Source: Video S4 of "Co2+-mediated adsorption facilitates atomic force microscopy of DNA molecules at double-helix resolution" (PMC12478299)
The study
The authors adsorb linear 496 base pair DNA, made by PCR, onto freshly cleaved mica using divalent metal ions (Co2+, Ni2+, Mg2+), and image it in solution by AFM.

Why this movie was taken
It is the nickel comparison in a series that varies ion type and concentration. DNA was adsorbed with 1 mM Ni2+ and kept in buffer with the same ion concentration (12.5 mM NaCl, 12.5 mM HEPES, pH 7.4), at room temperature. High-speed AFM in AC mode, 300 lines per s, 512 × 512 pixels, about 1.7 s per image, flattened and drift-aligned. There is no fluorescence: colour shows height, dark low and gold to white high (bar -0.5 to 1.5, presumably nm). Single panel, clock at top left, scale bar 60 nm. The first and last frames show different molecules and the number of distinct frames exceeds what the clock allows, so several recordings may be joined and the clock may restart.

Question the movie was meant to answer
How do individual DNA molecules behave on the surface over time under this condition?

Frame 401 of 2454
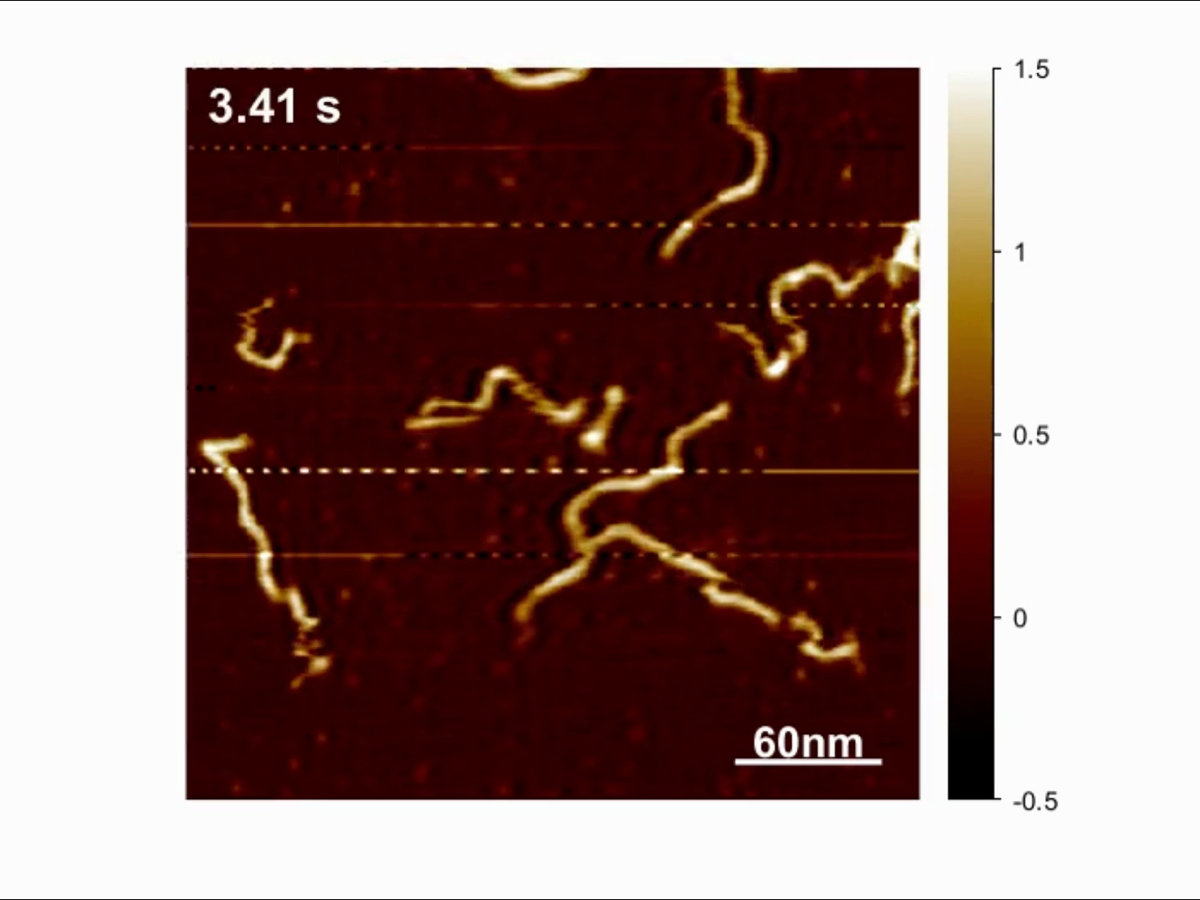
A second recording opens here on a new set of linear double-stranded DNA, held on mica by divalent ions, probably Ni2+ at 1 mM. DNA phosphates and mica are both negatively charged, so they repel until Ni2+ draws them together, probably through many weak, reversible bridges that compete with thermal motion and Na+. The movie asks whether this grip pins the DNA, lets it slide and bend, or lets it go.

The first recording (card 4A, 1.7 to 157 s) showed a firm but not absolute grip. Its long duplexes, each about 140 nm, mostly kept their course among many tall particles. One arch lost its square shoulder between 53 and 58 s, and a neighbour's end hooked from about 104 s and closed into a small loop by 126 s. At 496 base pairs B-form DNA should measure about 170 nm, so smoothing, scale or a shortened helix may hide some length.

The grip now looks uneven. Smooth stretches, such as the bent strand at the top, held still while the tip passed. Jagged ends, clearest on the left-hand molecule, probably moved between scan lines about 3 ms apart. The branched central object traces to roughly 270 nm, so two duplexes probably touch or cross. Shorter pieces could be fragments or molecules partly too mobile to trace, and one frame cannot separate thermal motion from tip pushing.

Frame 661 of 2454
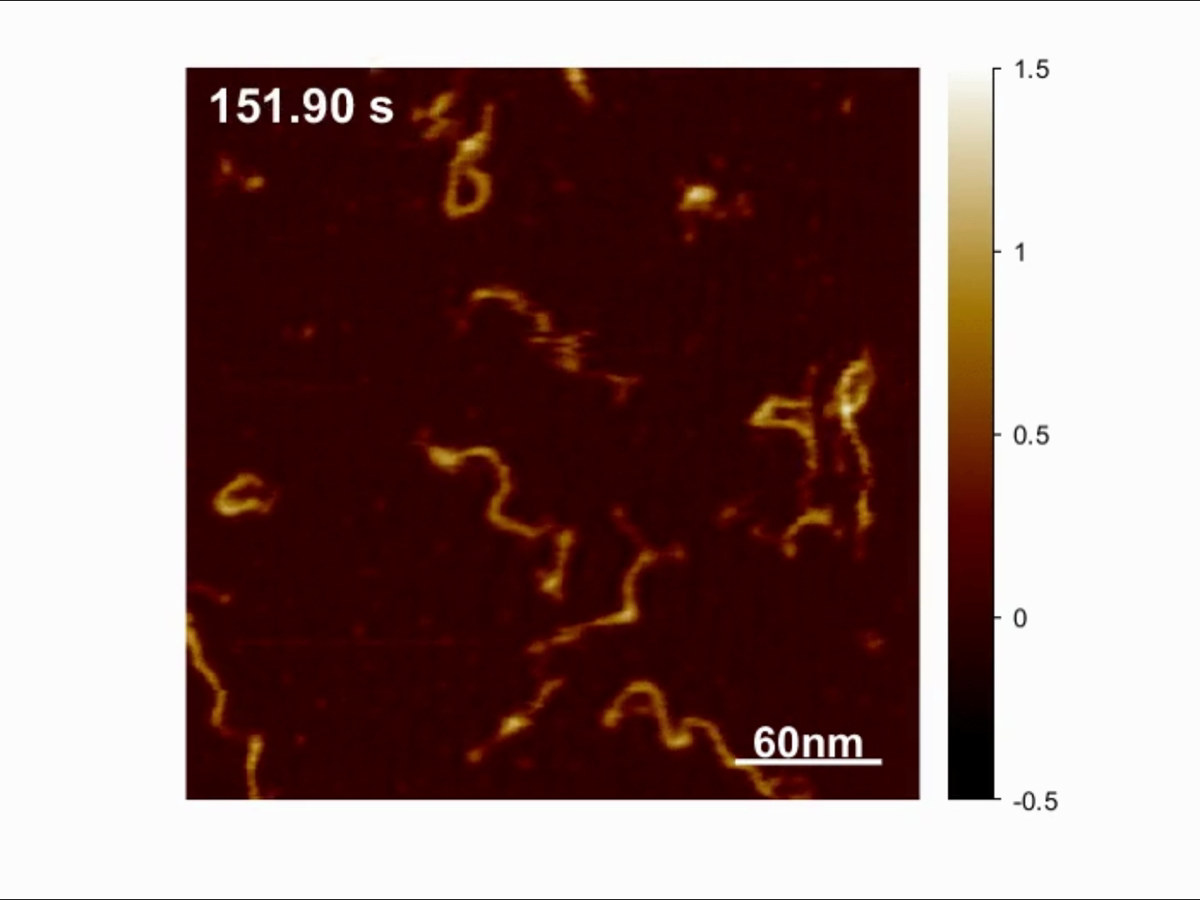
The DNA keeps its hold on the mica but not its shape: over about 150 s most molecules bend, pivot or fold in place, so Ni2+ bridges are probably breaking and re-forming a few at a time. The branched object lets go of its right-hand arm between 32 and 38 s, which supports two duplexes in contact rather than one molecule. Its other path then opens a gap at 66 s, later spanned only by a low, faint link, so that stretch is mobile or damaged.

Between 51 and 55 s the free end of the top strand swings by roughly 85 nm while its lower end stays put, as if anchored there, though detachment and rebinding within one or two images would look similar. The molecule left of centre curls up between 17 and 20 s and reopens by 32 s, so folding is reversible within seconds.

The upper arc, smooth at 128 s, is streaked and broken at 145 and 152 s, which favours mobile segments over cut DNA as the cause of such gaps. The long arc at the top edge closes after about 94 s into a small loop about 20 nm across; this is tight for DNA, and self-crossing, Ni2+ or tip pushing may contribute. The shared slow displacement is residual drift.

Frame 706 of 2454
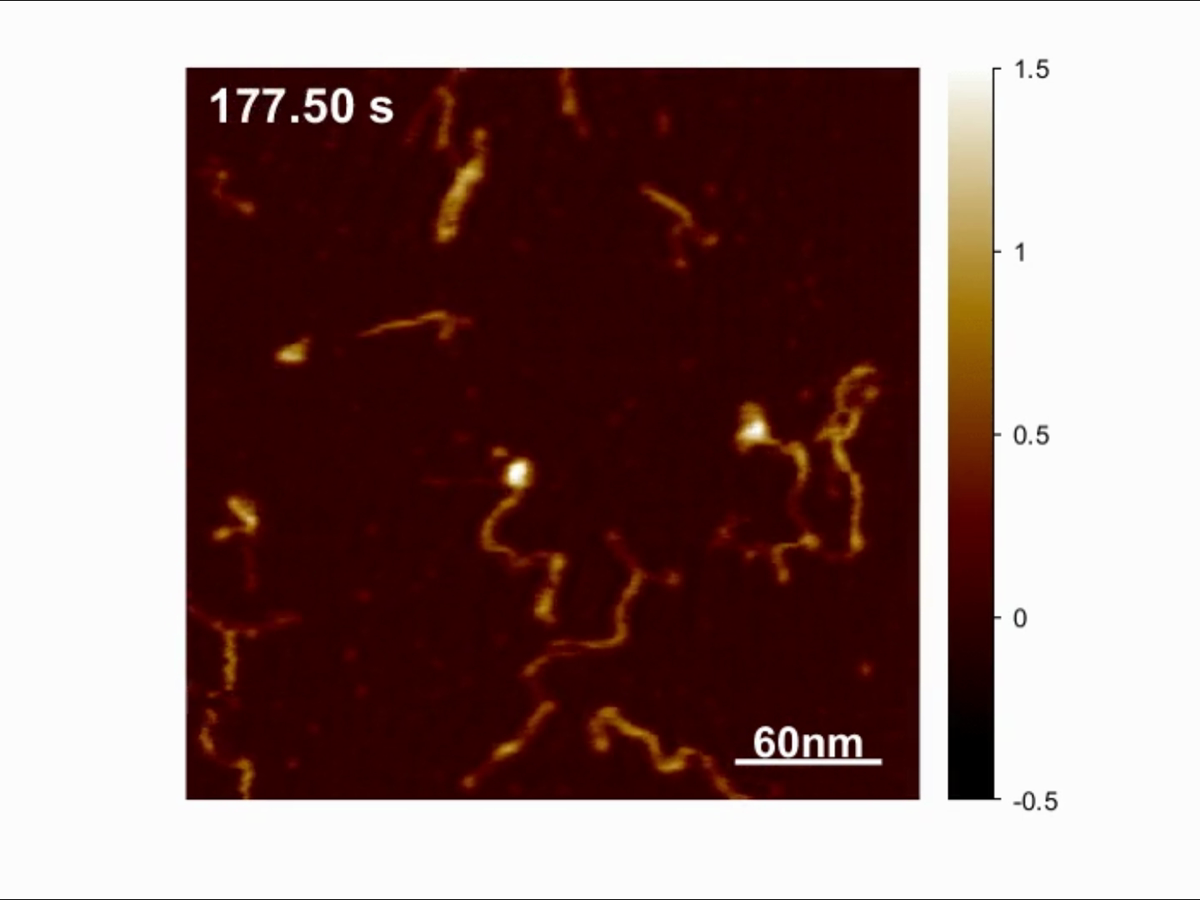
The DNA is now split between segments held firmly and ends that let go and fold. At 154 s the left-central molecule gathers into a knob about 40 nm in from where its end had lain. A low, faint line then joins the knob to a small spot at that old end position in every image to 177 s. The line tilts slightly and persists, so it is probably a real tether, thin or mobile DNA whose tip stayed anchored, rather than a scan streak. A loop of the neighbour to the right gathers into a second knob by 157 s. Both knobs persist and reach the top of the height scale, perhaps duplex piled on itself with help from Ni2+, though an adhering particle is possible.

The upper arc, streaked at 152 s, is a continuous S of about 90 nm from 154 to 162 s, confirming that its gaps were motion. It largely vanishes at 169 s, returns in place as a shallow bowl at 171 s, and by 177 s is replaced by a straighter piece and a compact one to its left. It probably loosened and re-bound twice, though exchange is possible. Meanwhile the top loop flattens into a rod, probably two duplexes side by side, and the upper-right clump opens, so compaction can reverse.

The central fork's low, thin arms persist, possibly frayed single strands.

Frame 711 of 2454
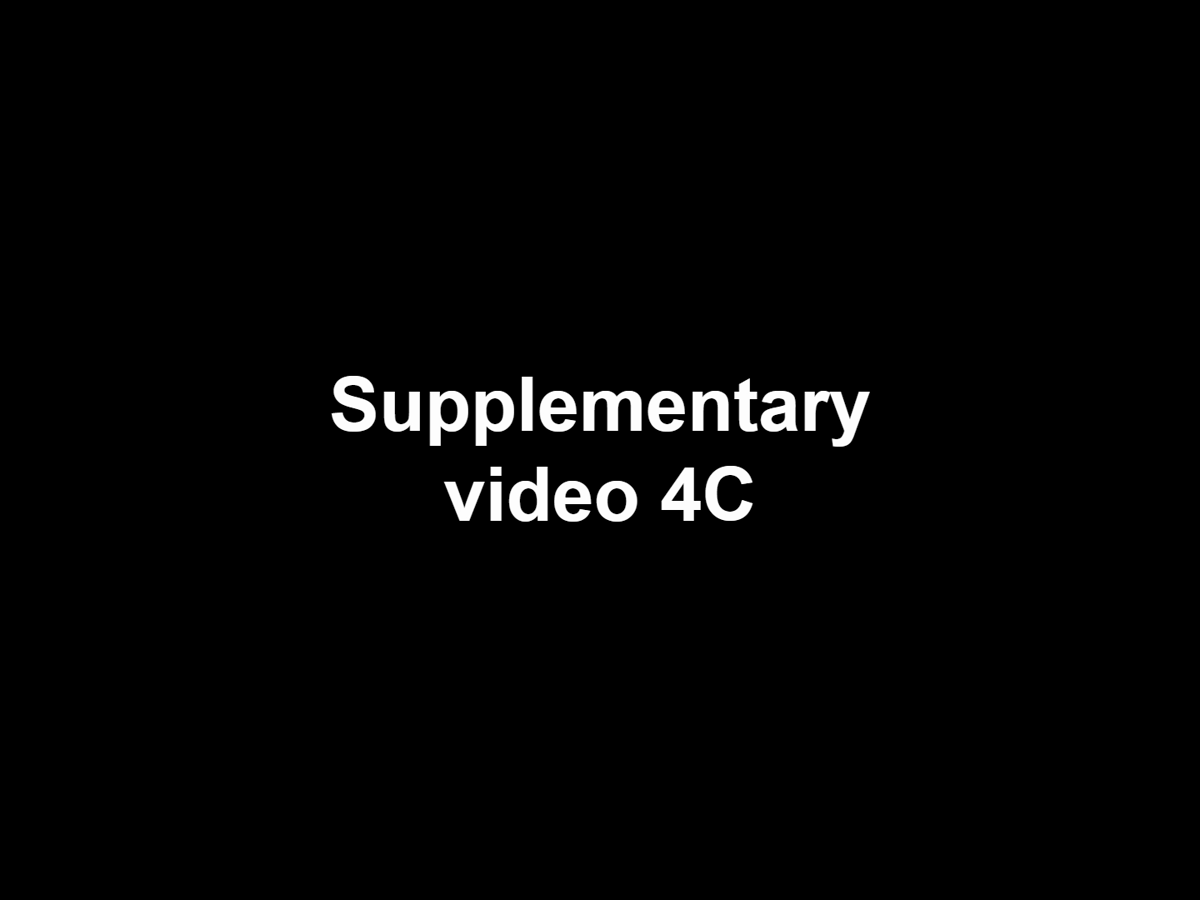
No DNA change can be read from this interval: the recording ends at 177.5 s and a title card for video 4C follows, so the vanished molecules did not desorb. When last seen, most molecules were still held on the mica, with both tall knobs still compact. Whether those knobs would have reopened, as the upper-right clump did, remains unanswered. Over its roughly three minutes, this recording favours a partial grip, probably many weak divalent-ion bridges that retain most of the DNA while letting ends and loops bend, fold and sometimes relocate.

The card supports the file being Video S4 and shows that it joins separate recordings. It names no ion or concentration, so nickel at 1 mM stays probable, and 4C could be a repeat or a different condition. Molecules that appear next should be treated as a new population, with no continuity of shape or time from those seen so far.

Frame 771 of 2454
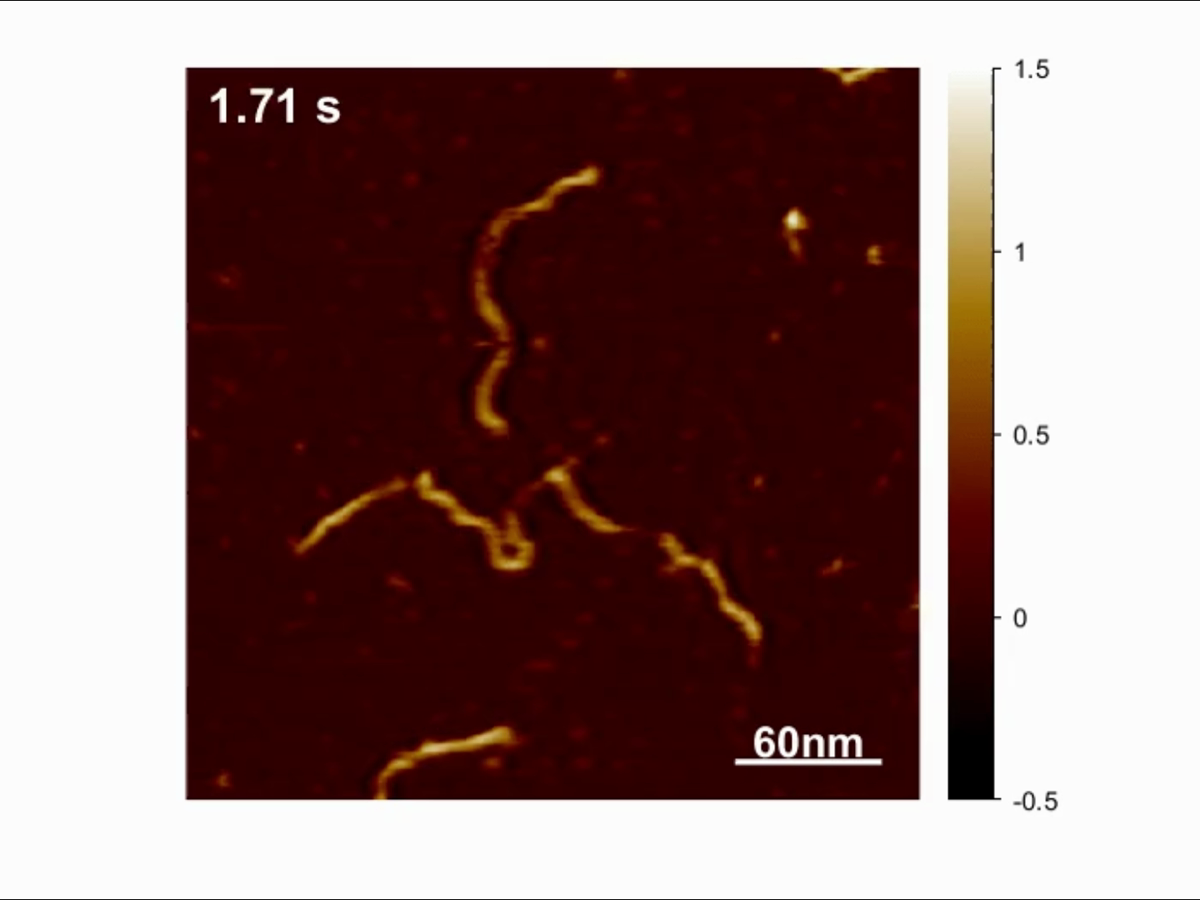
A new set of DNA molecules is bound to the mica, again with uneven grip along each one. The clock restarts at 1.71 s, so nothing here continues the earlier recording, and one image shows only where segments held still during the scan. The upper duplex is extended and gently S-curved, tracing to about 135 nm. It is probably one 496-base-pair molecule with some length lost to smoothing or a loose end. The brief sideways streak at its waist suggests a segment that slipped for a few scan lines, though a tip glitch could look similar.

The zigzag chain below totals roughly 270 nm, so it is probably two duplexes meeting end to end or overlapping. Its low, thin joins could be mobile or locally unpaired DNA. Its loop, under 20 nm across, would strain duplex DNA strongly, so kinking, crossing strands or ion bridging may hold it. Whether it opens will test that grip.

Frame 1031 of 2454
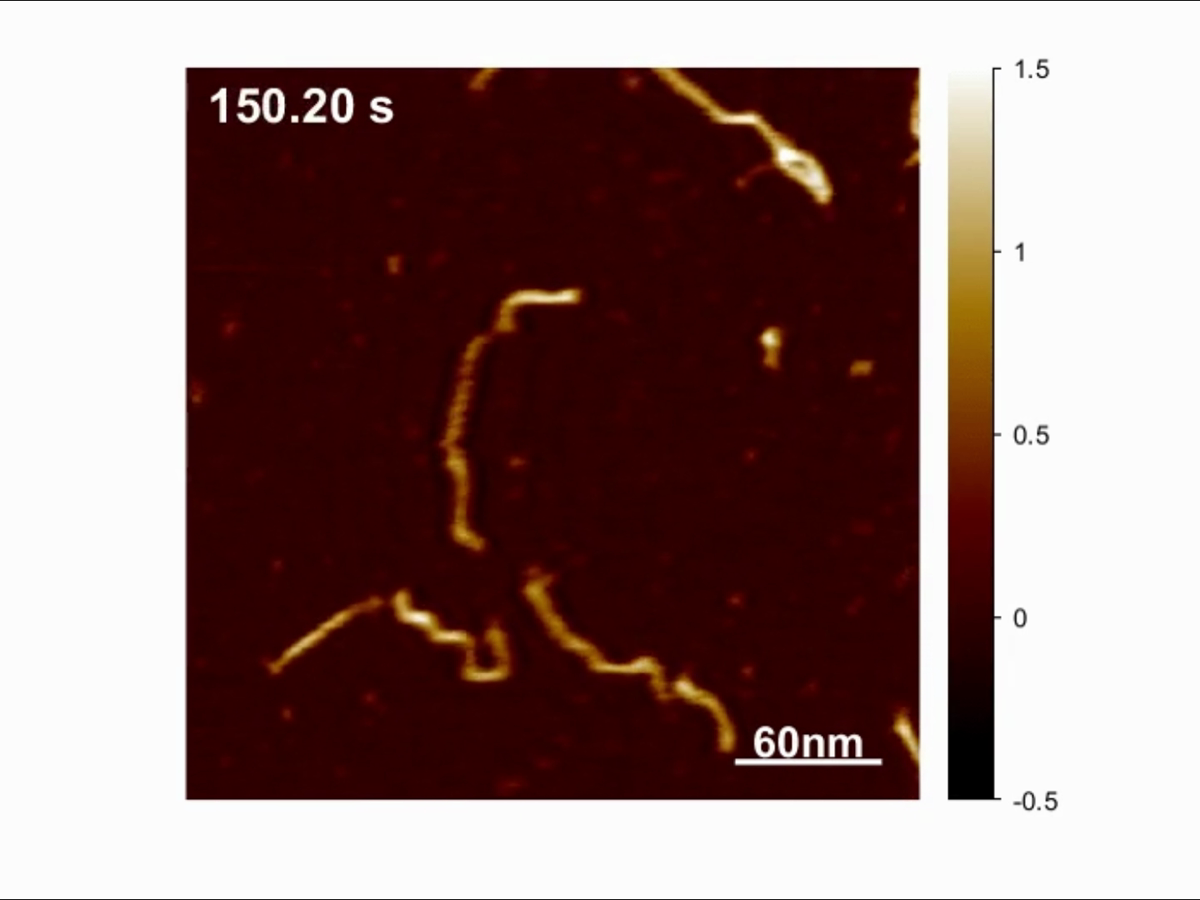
The DNA stays bound for 150 s and mostly keeps its course, while short segments work loose and settle again. The zigzag chain separates when its thin link disappears between 27 and 31 s, leaving pieces of roughly 120 to 140 nm, consistent with two duplexes in contact. Its tight loop opens by 51 s, recloses by about 60 to 70 s, then relaxes into a wider hook by 121 s before tightening again after 138 s, so whatever held it shut was weak and reversible. The low gap in the right-hand piece fills in within 10 s and the same stretch slips again at 14 and 145 s, favouring mobile rather than damaged DNA.

The largest change is at the upper right, where one arm of a V-shaped molecule folds back between 104 and 108 s into a tall lobe with a narrow central hole, probably duplex lying close beside duplex in a tight loop. A low whisker of about 15 nm projects from the lobe from then on and changes its angle, perhaps a loose or frayed end; both are still present at 150 s. The upper duplex gains a sharp bend near its end at about 137 s, so local bridges are probably re-forming in new places. The bottom molecule leaves by drift, not desorption.

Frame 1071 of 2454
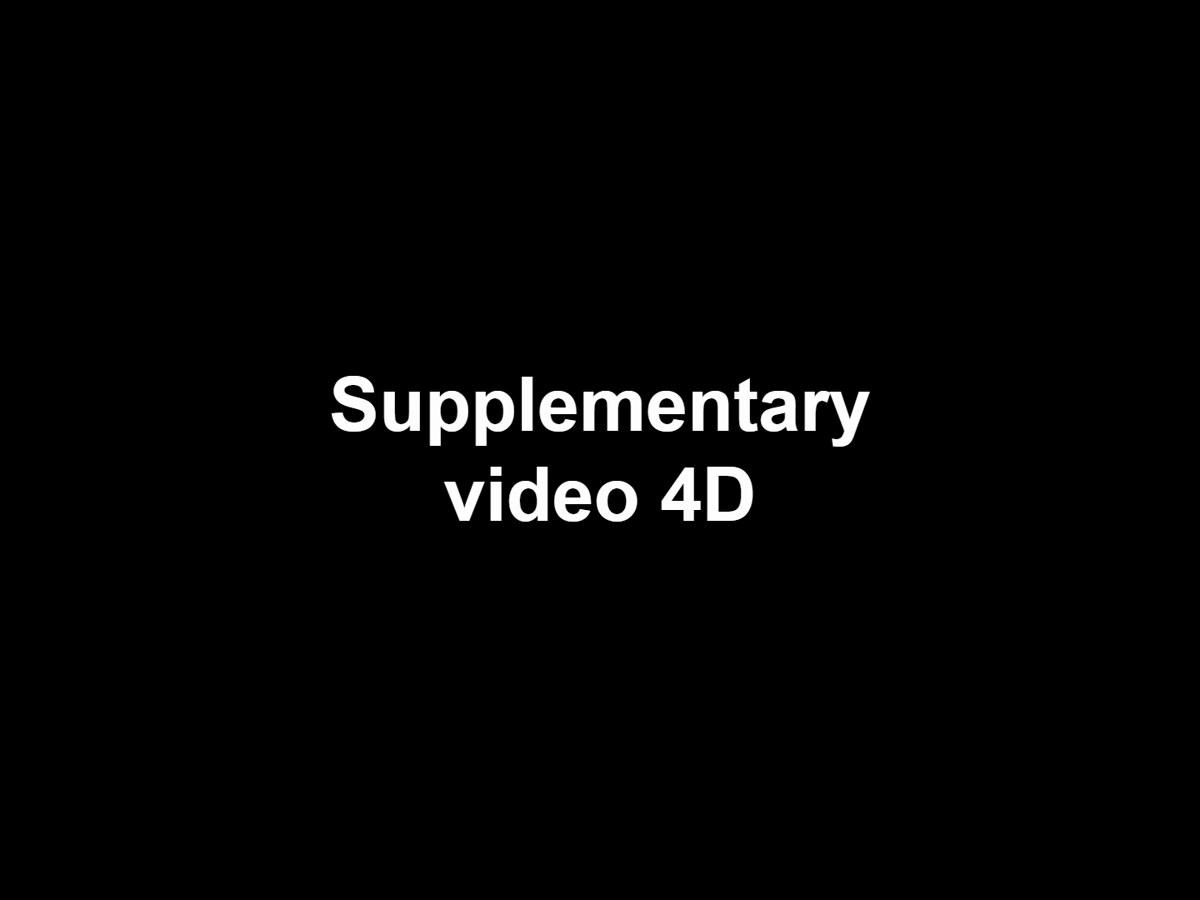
Most of the DNA stays firmly bound for the next 14 s, then several molecules rearrange at about the same time. The upper duplex keeps its sharp bend throughout, so that new position is stable for about 35 s. Between 164 and 167 s the hook of the lower-left molecule loses its upright arm, and a thin line parallel to the scan reaches from it to the lower-right molecule, which suggests a freed end dragged along by the tip. By 171 s the hook is a compact, taller spot. In that same last image the lower-right molecule gains a tall knob and loses roughly 25 nm of visible midsection, leaving only a low, faint line, while streaks appear on the lower half of the upper duplex. The missing stretch has probably folded into the knob or become too mobile to trace, although a break cannot be excluded. Such near-simultaneous changes could be coincidental thermal release of ion bridges, but the dragged line makes tip contact, perhaps a brief rise in force, more likely.

The upper-right lobe narrows without unfolding. A title card for video 4D then follows, so this population did not desorb, and whether the gap would refill is unknown.

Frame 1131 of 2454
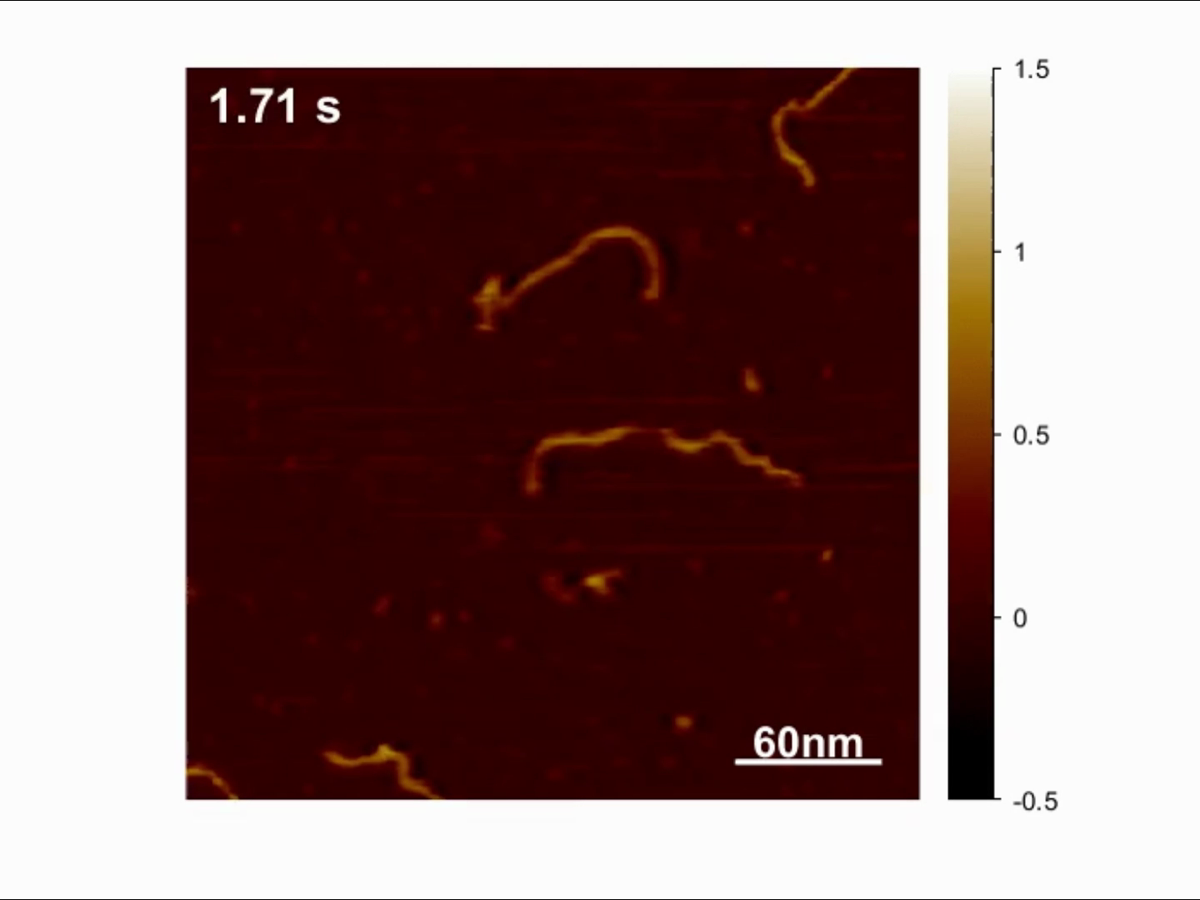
A fresh population of DNA starts this fourth recording, with the clock back at 1.71 s, and it shows the same uneven grip on the mica. The arched duplex is smooth through its body, so ion bridges probably held that stretch still as the tip passed. Its left end is gathered into a taller, crosswise-barred tuft, which suggests an end folding or flicking between scan lines.

The central duplex combines a smooth left half, a low, thin link about 65 nm from its left end and a jagged right half. It traces to about 135 nm, close to the 140 nm of smooth molecules in the first recording, so it is probably one whole 496-base-pair molecule. The arched one traces to about 115 nm and probably has the rest gathered in its tuft, though a fragment is possible. The link could be a mobile stretch, damaged DNA or a junction between two shorter pieces; whether it fills in or separates will help decide.

The small isolated spots could be DNA fragments, briefly held segments or adsorbed salt.

